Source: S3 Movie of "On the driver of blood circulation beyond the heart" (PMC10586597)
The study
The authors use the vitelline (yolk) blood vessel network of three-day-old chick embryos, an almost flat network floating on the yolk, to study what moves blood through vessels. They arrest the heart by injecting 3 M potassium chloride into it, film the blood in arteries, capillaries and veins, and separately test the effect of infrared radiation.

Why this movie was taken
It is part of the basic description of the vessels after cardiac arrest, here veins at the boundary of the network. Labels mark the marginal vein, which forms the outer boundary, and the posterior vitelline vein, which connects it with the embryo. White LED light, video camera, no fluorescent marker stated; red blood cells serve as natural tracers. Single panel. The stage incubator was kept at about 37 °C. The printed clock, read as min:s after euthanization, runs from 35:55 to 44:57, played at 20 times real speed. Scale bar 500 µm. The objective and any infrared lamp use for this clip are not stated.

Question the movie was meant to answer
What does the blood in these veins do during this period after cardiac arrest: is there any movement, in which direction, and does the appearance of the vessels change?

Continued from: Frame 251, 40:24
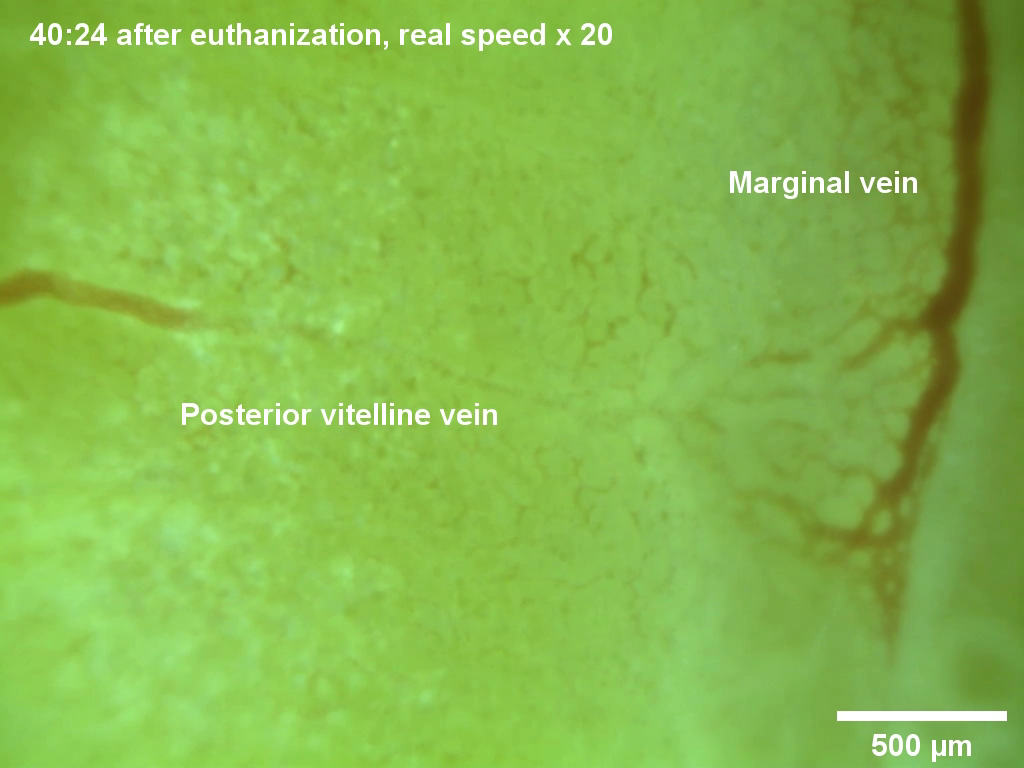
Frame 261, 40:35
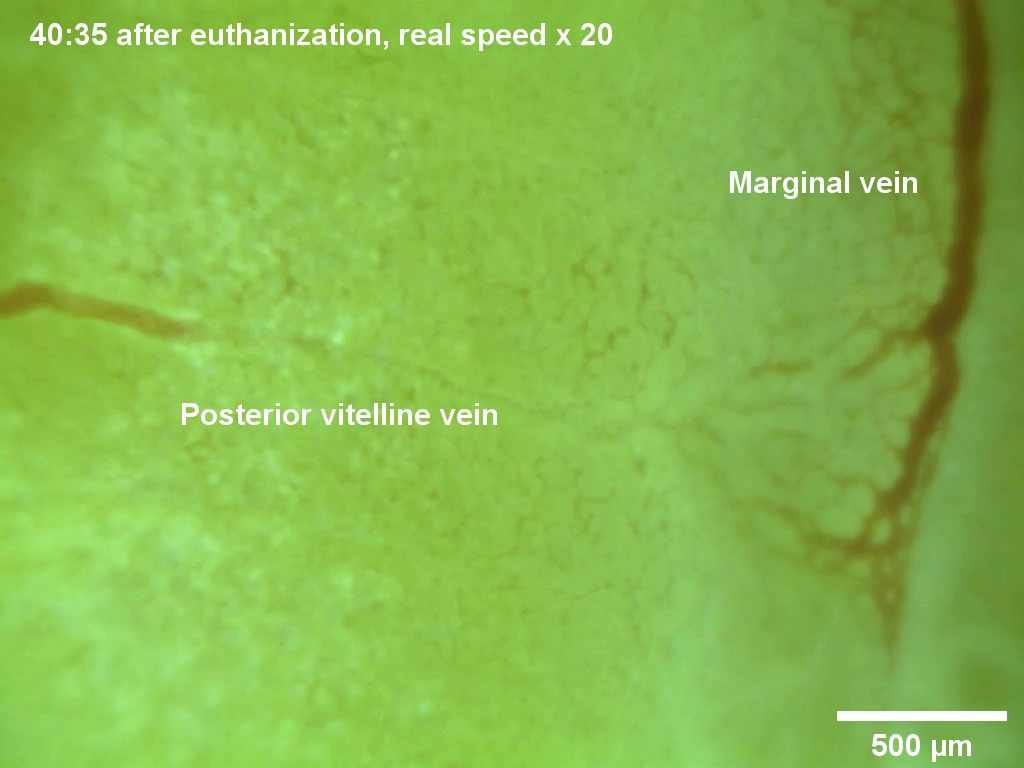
Red cells continue toward the embryo as a thin stream running into a nearly motionless column. Over these 11 seconds clumps in the posterior vitelline vein move at about 11–14 µm per second in the rim-side half and 5 µm per second just before the column, while cells packed in its end move 0.5 µm per second at most. The boundary beside its tissue landmark is thus the place where moving cells join stopped ones. Its stillness says little about the flow behind it.

The long rootlet from the marginal vein's tapering end goes on supplying cells at about 6 µm per second, and a middle one at about 2. The neighbouring rootlet's isolated segment stays in place across its pale gap but looks thinner and paler. The fine mesh beside the marginal vein sharpens meanwhile, so a focus change could explain the paling, and the clearer mesh is not evidence of refilling.

The membrane drifts about another 30 µm, carrying vein and rim together. The marginal vein keeps its filling and calibre, and the drift produces no surge or reversal.

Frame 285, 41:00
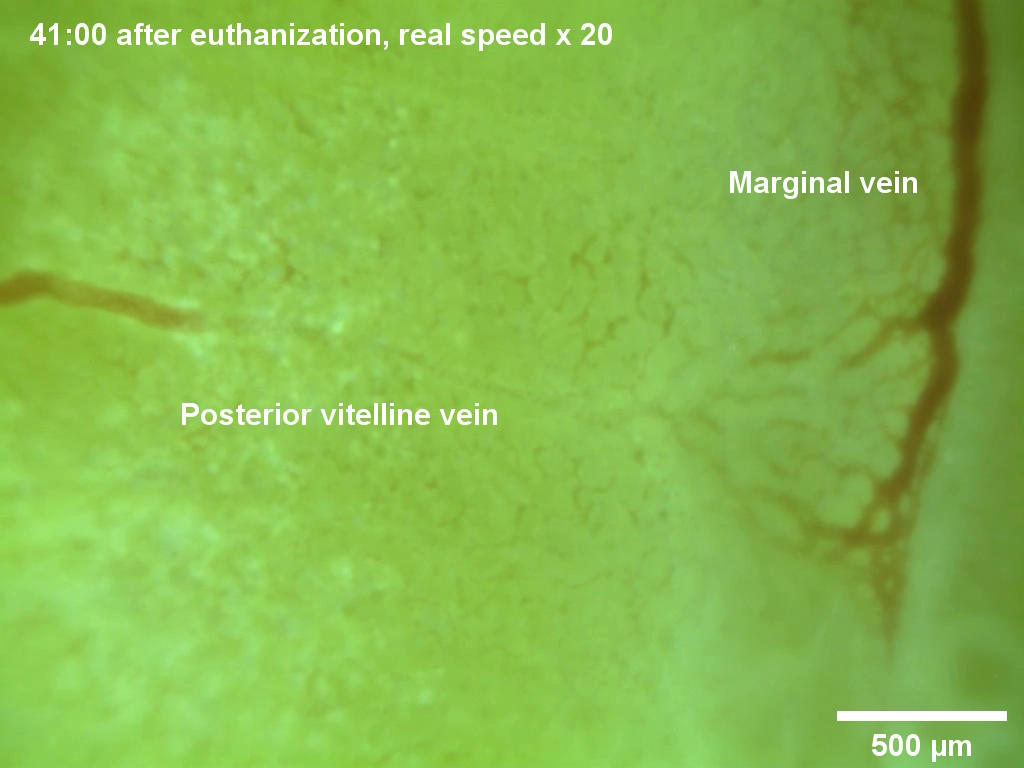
Red cells still pass along the posterior vitelline vein toward the embryo, in patches rather than evenly. A denser clump enters the middle stretch late in these 25 seconds and moves on toward the column, which is why the trace there looks patchier. Speeds fall from about 17 µm per second near the confluence to 9–10 midway and 4 before the dense column. Its own end hardly moves but darkens slightly, so cells are still being added to it.

The neighbouring rootlet's isolated segment is as distinct as before, so its earlier paling was probably focus rather than cells leaving, and those cells are still best read as held in place. The long rootlet delivers cells at about 7 µm per second and a middle one at about 4. The confluence is therefore still being supplied, with gaps between clumps that probably reflect uneven release of cells from packed rootlets.

The membrane drifts about another 30 µm, much of it in the last few seconds, carrying vein and rim together without a visible surge or reversal.

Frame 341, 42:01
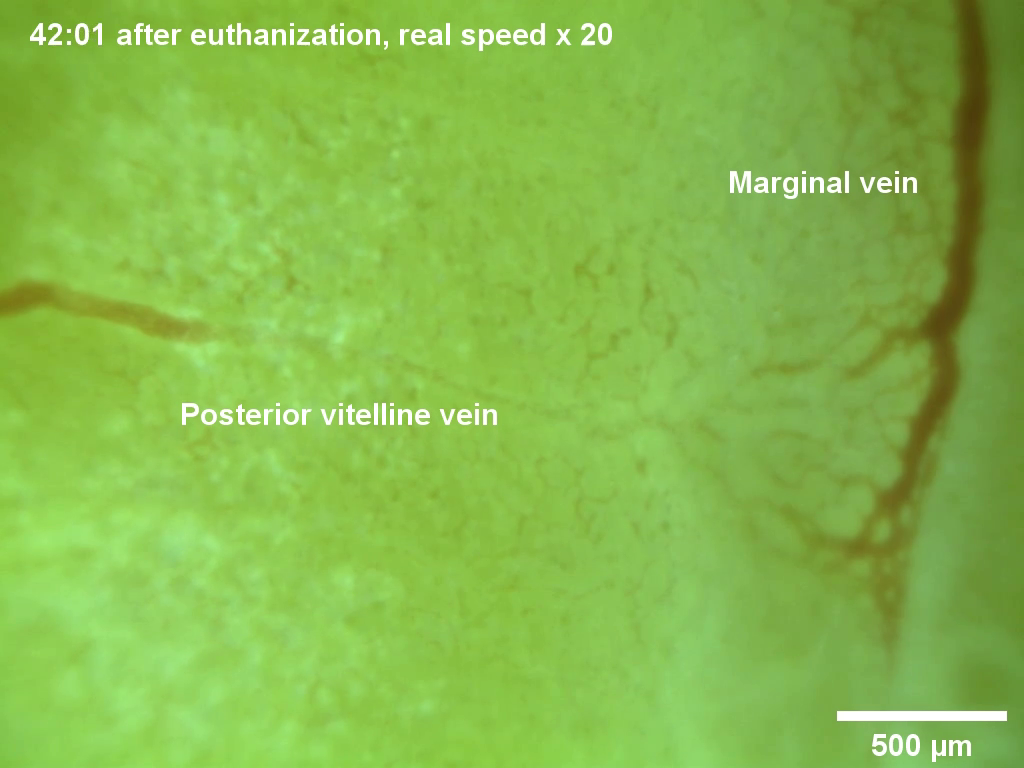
Red cells keep flowing toward the embryo and stack against the posterior vitelline vein's dense column, which lengthens slightly toward the rim. Over these 61 seconds clumps travel at about 16 µm per second near the confluence, 8–9 midway and 5 before the column, dropping to 2–4 µm per second in the last 100 µm. The stretch just behind the tip becomes denser and widens to about 65 µm, and the boundary advances by some 10–20 µm. Deeper in, cells creep toward the embryo at about 0.5 µm per second.

An almost fixed boundary here reflects the balance of a sparse supply and slow packing, not a standstill of the blood. Plasma probably seeps on between the packed cells or helps to distend the vein, since the stream behind keeps moving.

The long rootlet supplies cells at about 10 µm per second. The neighbouring rootlet's isolated segment looks thinner but keeps its place and pale gap, and the marginal vein remains densely filled. The membrane swings by several tens of micrometres and ends about 30 µm away, carrying column and landmarks together, without changing the direction of flow.

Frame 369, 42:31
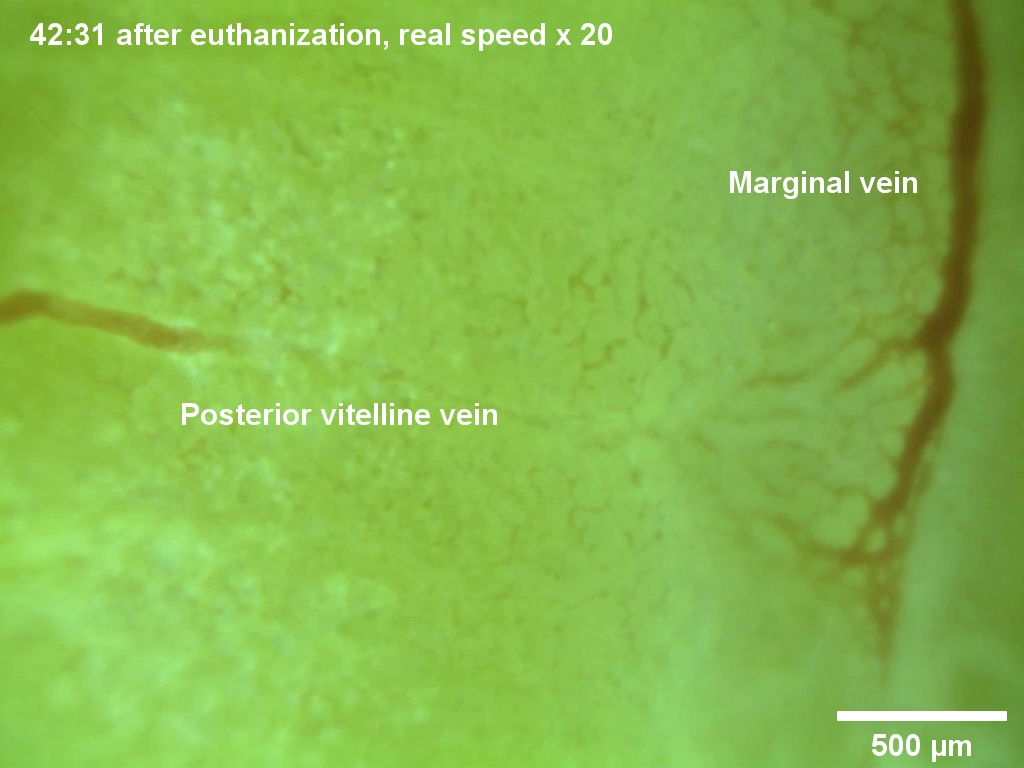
The dense column now grows visibly toward the rim because red cells arriving from that side stop and collect at its end. A thin, pale tongue lengthens from the column by roughly 60–100 µm over 30 seconds. This might suggest backflow, but the cells move the opposite way. Clumps come from the confluence at about 16 µm per second and approach the tongue at about 5. They slow from about 2 to 0.5 µm per second within it, always toward the embryo. The boundary advances as a queue lengthens, and the tongue is thin because few cells have yet collected.

The column behind scarcely moves, so what halts the cells is probably the packed blood ahead of them and a resistance farther toward the embryo. The newly filled stretch may also be widening as they accumulate.

The long rootlet still supplies cells at about 10 µm per second, and the marginal vein and rootlet stubs stay filled. The membrane drifts about 30 µm, mainly across the vein, which does not account for the lengthening. The force moving the stream is still unresolved, but nothing here requires pressure from the embryo side.

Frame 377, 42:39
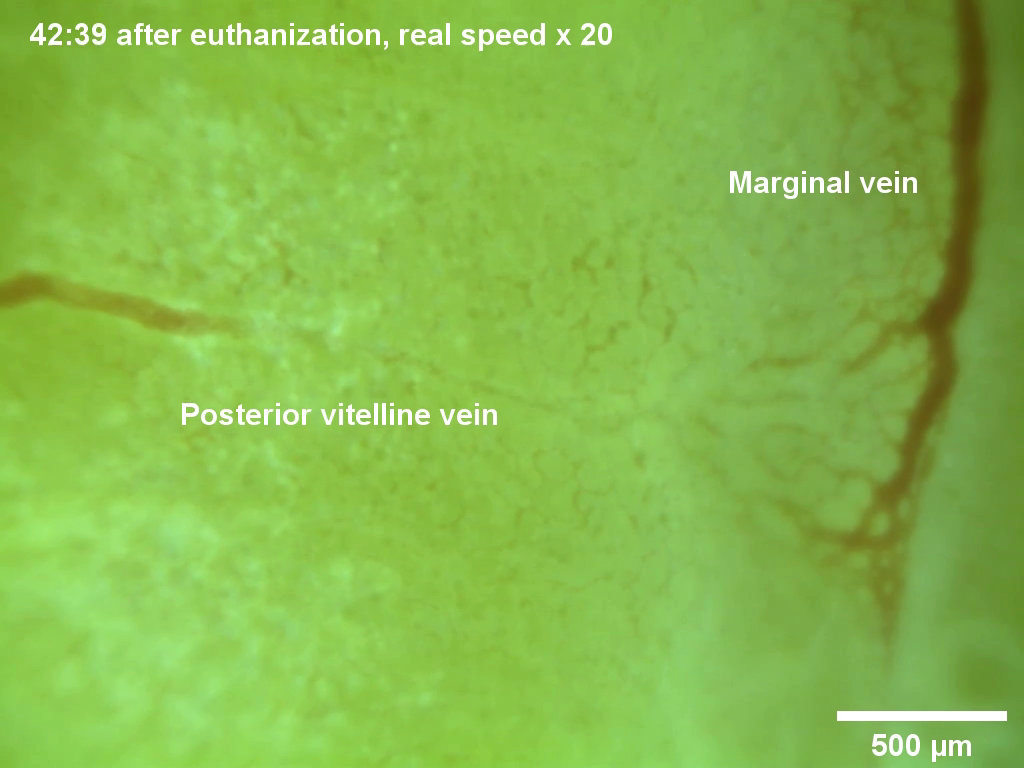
Red cells continue to arrive at the tongue from the rim side and thicken it. Over eight seconds the tongue becomes somewhat denser near its base, while clumps upstream move toward the embryo at about 19 µm per second near the confluence, 8 midway and 4–5 as they come close. Cells inside the tongue are almost still. The gain is therefore stacking of newly delivered cells, and the tip's advance toward the rim, no more than about 20–30 µm, marks the growing end of that stack.

A hair-thin thread becomes visible again farther toward the confluence. It coincides with the moving stream, so it probably shows sparse passing cells, made clearer by a small focus change.

The membrane jogs one way and back within about three seconds, then drifts roughly 50 µm, vein and rim nearly together. The stream neither surges nor reverses with this motion, so displacement is a poor explanation for the column's growth. The long rootlet supplies cells at about 7 µm per second, and the marginal vein stays filled.

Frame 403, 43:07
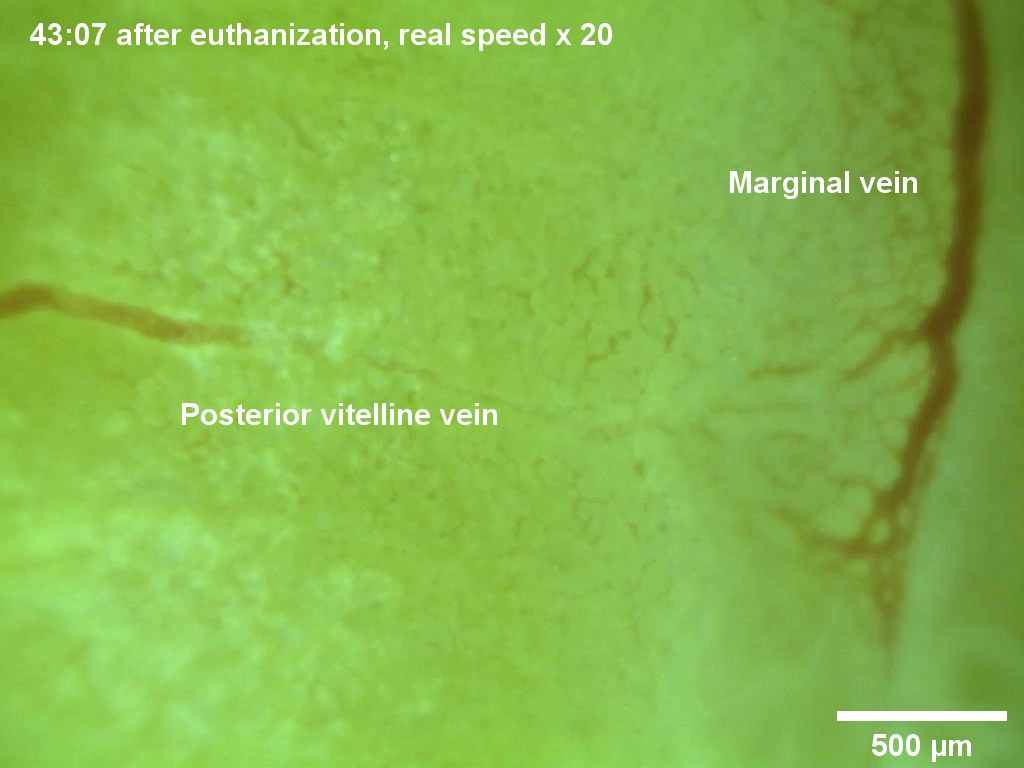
Red cells are now packing into the stretch in front of the old column, and the zone where they stop is moving toward the rim. The former pale tongue becomes broader and denser and merges with the column, its dense edge advancing about 40 µm in 28 seconds, or 1–1.5 µm per second. Cells within it no longer move measurably. Those just beyond have slowed to about 2 µm per second or less, and farther back the stream still heads for the embryo at 3–5 µm per second. Midway along the vein a clump of cells lingers for several seconds before moving on, so passage through the narrow stretch has become halting.

The supply itself persists: the long rootlet still delivers cells at about 10 µm per second. Slowing that spreads upstream from the packed end while the rootlet keeps flowing fits rising resistance downstream better than a failing source.

The neighbouring rootlet's segment dims and returns in place, and the marginal vein stays filled. The membrane's further drift of about 30 µm drives no visible surge or reversal, and the force behind the flow remains unresolved.

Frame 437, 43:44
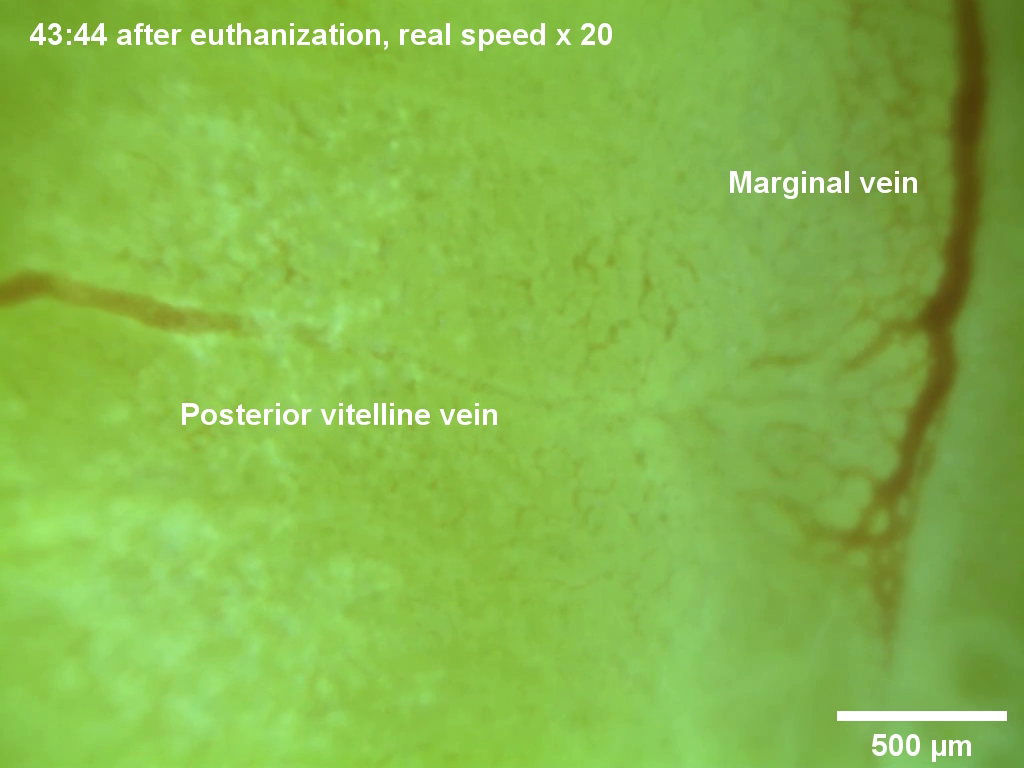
A dense clump of red cells travels down the posterior vitelline vein toward the embryo and comes to rest ahead of the column. Early in these 37 seconds it moves at about 7 µm per second, then slows, spreads and halts roughly 200–250 µm short of the column's end, in line with the stacked cells. This delivery makes the pale, narrow line that now extends 200–300 µm beyond the column: its cells came from the rim rather than leaking back from the embryo side.

The column's own edge also gains a further 10–20 µm and its last stretch darkens, while the cells inside it stay still. The place where arriving cells stop has thus moved well toward the rim, beyond the dense end itself. Small aggregates catching in a narrow lumen may explain why the new deposits are broken rather than continuous.

The long rootlet goes on feeding the confluence at 10 µm per second or more, with a middle rootlet at about 4, and the marginal vein and rootlet stubs stay filled. Vein and rim drift together by about 30 µm, too uniformly to explain a local gain of cells.

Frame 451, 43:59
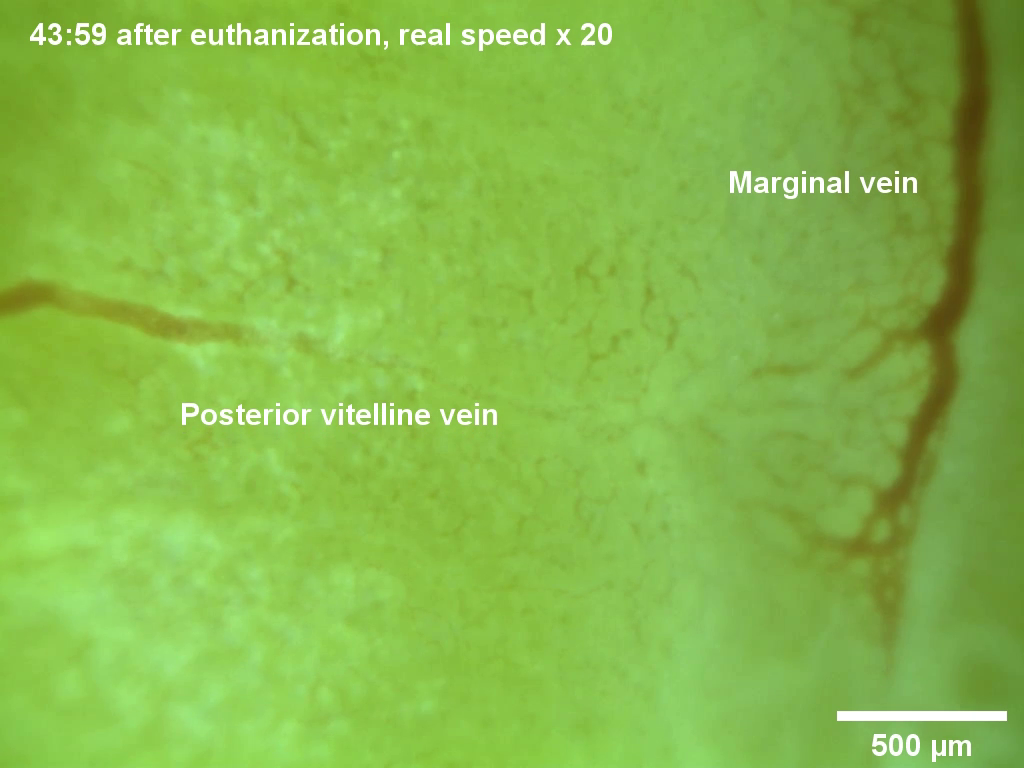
Red cells have now stopped along a longer embryo-side stretch of the posterior vitelline vein, while the rootlets go on delivering more. The dense column and the beaded line beyond it show movement of no more than about 0.5 µm per second over these 15 seconds. Midway to the confluence cells still edge toward the embryo at about 2 µm per second, and the long rootlet carries them at about 12. The stopping zone thus lies well beyond the column's end.

The beaded line keeps its broken pattern, and the bead farthest from the column darkens slightly. This fits cells caught in clumps along a narrow, plasma-filled lumen, each clump holding up those that follow. There is no sign of backflow.

The thread nearer the confluence fades while central capillaries sharpen, pointing to focus, so cell speed in that thread cannot be judged here. The marginal vein stays densely filled. The membrane drifts about 30 µm, carrying vein and rim together, without visibly pushing blood along.

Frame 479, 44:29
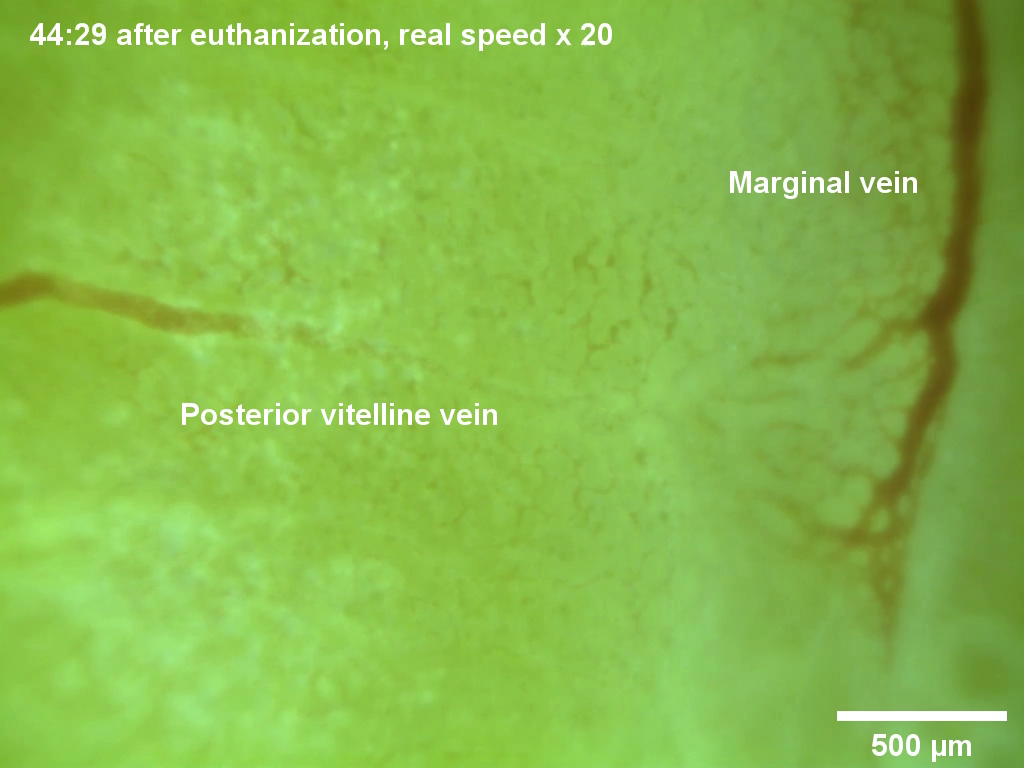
Red cells are still entering the posterior vitelline vein from the rim and heading toward the embryo, even though its embryo-side half stands still. In these 30 seconds sparse cells move at about 16 µm per second near the confluence and 3–4 midway, then halt around the beaded trace; the dense column beyond does not move measurably. The long rootlet supplies them at about 12 µm per second. The two halves of the vein are thus in different states, flowing at the rim end and jammed toward the embryo.

The beaded trace keeps much the same broken pattern and its outer bead darkens a little, as more cells lodge there. Because the stream upstream continues, some plasma must be accommodated: it may seep past the packed cells, leave through the wall or swell the vein, none of which this contrast can show.

The marginal vein stays densely filled. The membrane shifts briefly one way, then reverses, ending about 20–30 µm away. The column travels with its surroundings, so this motion again pumps no visible blood.

